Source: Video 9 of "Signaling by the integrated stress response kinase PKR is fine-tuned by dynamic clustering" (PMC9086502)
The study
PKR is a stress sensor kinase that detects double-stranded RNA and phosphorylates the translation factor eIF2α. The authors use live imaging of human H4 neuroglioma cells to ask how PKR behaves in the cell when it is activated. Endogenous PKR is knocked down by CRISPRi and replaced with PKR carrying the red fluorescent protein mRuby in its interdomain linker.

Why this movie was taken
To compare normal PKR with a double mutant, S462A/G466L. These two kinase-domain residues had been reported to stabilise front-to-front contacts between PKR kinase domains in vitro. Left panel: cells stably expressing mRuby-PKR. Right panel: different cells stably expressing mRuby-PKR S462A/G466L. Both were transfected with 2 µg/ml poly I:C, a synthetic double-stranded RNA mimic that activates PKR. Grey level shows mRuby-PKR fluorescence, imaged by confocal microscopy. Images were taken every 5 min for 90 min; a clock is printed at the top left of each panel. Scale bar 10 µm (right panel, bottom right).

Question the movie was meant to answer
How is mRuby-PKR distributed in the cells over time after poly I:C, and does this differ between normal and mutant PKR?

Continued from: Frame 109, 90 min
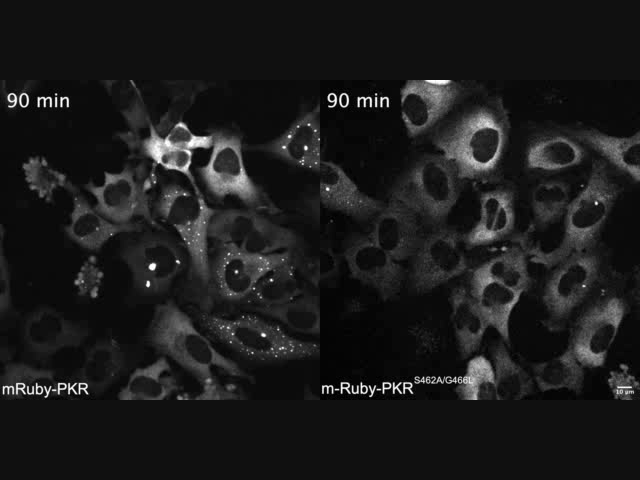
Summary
PKR is a cytoplasmic sensor. From other work, long dsRNA gathers PKR molecules so that their kinase domains pair, autophosphorylate and then phosphorylate eIF2α, slowing translation; in A549 cells, PKR foci contain the transfected poly I:C (PMC9388085). Both versions begin dispersed. Normal PKR clusters in one cell at 10 min, in five by 25 min, and in others up to 85 min. Each cell switches within about 5 min, often dimming its soluble pool, and onset does not follow PKR brightness, so RNA delivery probably sets the timing. Clusters then diverge: the first responder condenses its PKR into one large body beside the nucleus by 60 min and a second by 70 min, some cells lose most puncta, and one renews them at 55 min. S462A/G466L clusters in one cell at 30 min, a second at 80 min and a third, weakly, at 85 min. Its fine puncta are lost within about 5–15 min, while compact perinuclear assemblies last longer, one for about an hour. A mutant cell divides at about 35 min with its PKR diffuse. Three normal cells and one mutant cell collapse and bleb by 90 min. mRuby reports PKR's location, not its kinase activity.

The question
The movie answers this partly. Normal PKR clearly moves from diffuse to cytoplasmic clusters (compare 0, 25, 70 and 90 min), in about ten of the twenty-odd cells. S462A/G466L clusters later, in three of a similar number of cells and less extensively: it is diffuse at 25 min, has one spot at 70 min, fine puncta in a second cell at 80 min, and a weak third response at 85–90 min. Weakened front-to-front contacts would plausibly explain this, with RNA binding and residual contacts allowing occasional assembly. So the mutant looks impaired rather than unable to cluster. Cause remains unproven, because this is one field per version, expression levels cannot be securely compared, and RNA uptake is unseen. Fewer clusters need not mean weaker signalling: about a third of A549 cells lacking RNase L formed PKR foci without stress granules, a sign of translational arrest (PMC9388085).

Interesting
1. Normal clusters can reverse. The small cell beside the first responder is full of puncta at 25 min but almost diffuse at 70 min while still spread. Clusters might release PKR as RNA is degraded or as PKR becomes phosphorylated; a catalytically dead PKR is more enriched in foci in A549 cells (PMC9388085). I am fairly confident of the loss, but not of the cause. Labelled poly I:C, photobleaching and phosphatase inhibition could test it.

2. Many responders of both versions keep one dominant spot beside the nucleus. In late normal responders it is there within 5–10 min of onset, and in the first responder a small punctum in the nuclear notch swells severalfold as the other puncta vanish and the cytoplasm drains. This could reflect microtubule transport toward the centrosome, or growth of one assembly at the expense of the rest. In other movies of this study many clusters stay scattered, so it is not inevitable. Faster z-stacks with a centrosome marker, with and without nocodazole, would separate these.

3. Normal nuclei show brighter patches at 0 and 25 min that fade at different times in different cells: by about 45 min in a bright cell, between 65 and 75 min in the elongated cell that clusters at 85 min, and after clustering in the cell at the outer edge. The staggered timing argues against one shared focus drift. PKR might leave nucleoli after poly I:C, but I am unsure. Z-stacks with a nucleolar marker and mock-transfected cells would tell.

